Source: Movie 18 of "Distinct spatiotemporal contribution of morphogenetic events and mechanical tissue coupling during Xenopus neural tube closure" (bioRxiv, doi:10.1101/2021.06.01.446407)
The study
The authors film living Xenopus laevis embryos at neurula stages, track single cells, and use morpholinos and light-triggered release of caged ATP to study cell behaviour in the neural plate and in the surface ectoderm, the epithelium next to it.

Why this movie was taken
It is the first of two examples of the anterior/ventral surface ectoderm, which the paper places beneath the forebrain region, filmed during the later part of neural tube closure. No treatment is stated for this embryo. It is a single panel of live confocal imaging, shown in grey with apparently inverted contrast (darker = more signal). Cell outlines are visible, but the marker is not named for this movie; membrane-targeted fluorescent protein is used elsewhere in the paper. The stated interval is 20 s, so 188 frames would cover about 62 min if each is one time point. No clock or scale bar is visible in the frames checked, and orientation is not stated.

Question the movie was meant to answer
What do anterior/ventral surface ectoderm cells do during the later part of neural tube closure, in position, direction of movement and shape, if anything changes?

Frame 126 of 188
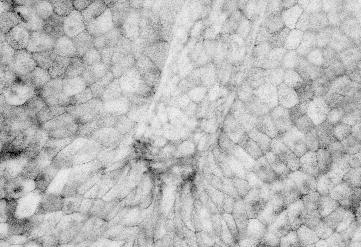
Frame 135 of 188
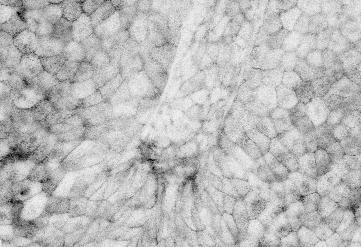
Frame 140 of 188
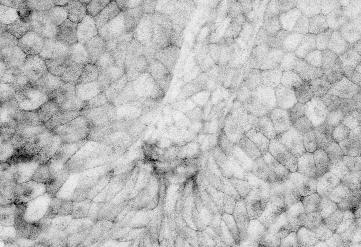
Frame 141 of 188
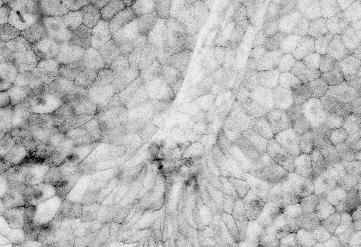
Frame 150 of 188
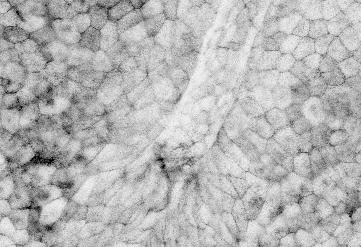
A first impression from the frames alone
A smooth multicellular seam forms beyond the tip and bows away from the fan-side sheet. Frames: a fairly straight dark line beside the central radial cell (about frames 123-140) becomes a continuous smooth curve by about frames 150-166. It is convex toward the central strip and the opposite side, and it persists to the end. Earlier notes mention it only as a curved boundary. Established: a boundary under line tension tends to straighten, while a bowed one needs a pressure or stress difference across it. Inference: the fan-side ectoderm may press against, or start to override, the anterior strip. That would be local evidence for push as well as pull, and it could be the start of a midline ectodermal seam ahead of plate closure. The boundary could also be a contractile arc, or a tilted fold edge seen in projection.

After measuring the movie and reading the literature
Smooth curved ectoderm line marks narrowing strip
In one filmed frog embryo, two existing cell-border lines in the skin just in front of the closing neural plate come together into one smooth, slightly bowed dark line, and nothing measured shows that one skin sheet is pushing on, or sliding over, its neighbour.

The tests that would show push, pull or overlap (depth sections, myosin imaging, laser cuts) cannot be run on this movie, and the moment when the line becomes single was not filmed. What follows concerns one line in one embryo.

In front of the closing forebrain plate, surface ectoderm cells stretch into a fan that converges on the tip. On its left a smooth dark line leaves the tip, bows toward the pale central cell and hooks back along the lower border of the fan cells. It is clear from frame 141 to 188. It is not a new structure at 123: its left border and lower edge are visible from about frames 92-118. At y=190 two dark lines approach from 11 px apart at frame 100 to 6 px at frame 140, and are one at frame 141.

Between 140 and 141 the movie is cut. The frame difference nearly doubles, and four of five regions jump in their ordinary direction; the right fan does not stand out. I infer about 13-15 missing intervals. The bow is about 2 px before the cut, about 3 px after it and about 2 px at the end, so it does not build up while filmed, but the rise and a jump in contrast do fall in the unfilmed gap.

The strip beside the line keeps narrowing; the pale cell goes from 13 to 4 px, mostly after the cut. Horizontal velocity falls across the whole waist, and did so before the line formed. There is no sharp step such as the same method finds in a synthetic sliding edge. Against a purely smooth squeeze, the gradient is two to three times steeper just on the strip side of the line and vertical velocity changes there too, so slow slip or sinking could be hidden. My reading, about 70%, is that slender cells are squeezed or sink until their borders merge. The label is membrane GFP (Supp Fig 3D), so darkness is no evidence for a contractile cable. The pale cell still separates the two sides at the end, so no midline seam is seen.

None of five other movies shows the line, and none is a fair test.

The paper shows this embryo and reports passive stretching of these cells without mentioning the line. Convergence of ectoderm into a semi-rosette at a closure point is known in mouse, as are gathering cells and a midline groove. What remains is a minor description; the push, override and seam readings are not supported. The stills are stamped only to 24 min, so the time base is uncertain.

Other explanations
(a) Fan sheet overriding the strip, about 12%. For: the slender cells' upper parts vanish at the line while lines below the hook remain, and the steep gradient and shear beside it. Against: no sharp step as in the synthetic slide. Slow overlap not excluded; the decisive interval is missing.
(b) Contractile supracellular cable, about 8%. For: smooth, dark, contrast higher after the cut. Against: the label is mem-GFP (Supp Fig 3D), so darkness is membrane signal; two merged membranes are darker anyway; contrast fades after about f165. Untested.
(c) Push from the fan without overlap, about 7%. For: convex to the strip; bow larger just after the cut. Against: bow does not grow while filmed and relaxes late. A bowed outline alone does not tell push from pull. A bowed cell border on the right, about (182,207) to (197,231), is visible by eye at f106-139. Untested by force.
(d) Midline ectodermal seam, about 3%. Against: the pale cell still separates the sides at f188, 4 px wide.
(e) Display or noise artefact: rejected; tracked in all 7 rows through f146-188.
Groove or fold edge seen in projection is included in the main reading; depth data are absent.

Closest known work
Nearest for the tissue: PMC9340557 (passages opened; published version of the source): same stretching of anterior SE by the folding plate; no boundary line.
Nearest for the geometry: PMC7008250 (passages opened): mouse spinal zippering, SE cells shorten medial borders, converge in a semi-rosette and later elongate; differs in species, and it lies at a fusion point between opposing folds.
PMC6069860 (passages opened): mouse hindbrain neuropore, boundary cells gather and a midline groove forms in the newly joined sheet; differs in site and in following contact of the folds.
Not opened, search abstract only: PMC8126771 (purse string at the mouse hindbrain gap); PMC10733383 (constricting cells and elongation of neighbours in Xenopus).
Left as new: only the description of one bowed line formed by two converging borders ahead of the frog anterior tip, n = 1; its cause is untested.

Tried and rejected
Row tracker at f120-140 mixed two lines; those curvatures are discarded. Minimal-path trace failed at f136 and slipped at f112-120. Phase-correlation script errored, replaced by template matching. Sliding edge tested with one synthetic speed (0.5 px/frame): no comparable step, but a locally steeper gradient and a small shear are present. A sudden mechanical event at 140/141 was considered: missing frames fit better, though the right fan region does not show the jump. Searched Movies 7, 8, 9, 17, 19 for the line: 0 of 5, none a fair test. Not run: depth, myosin, laser cuts (no data).

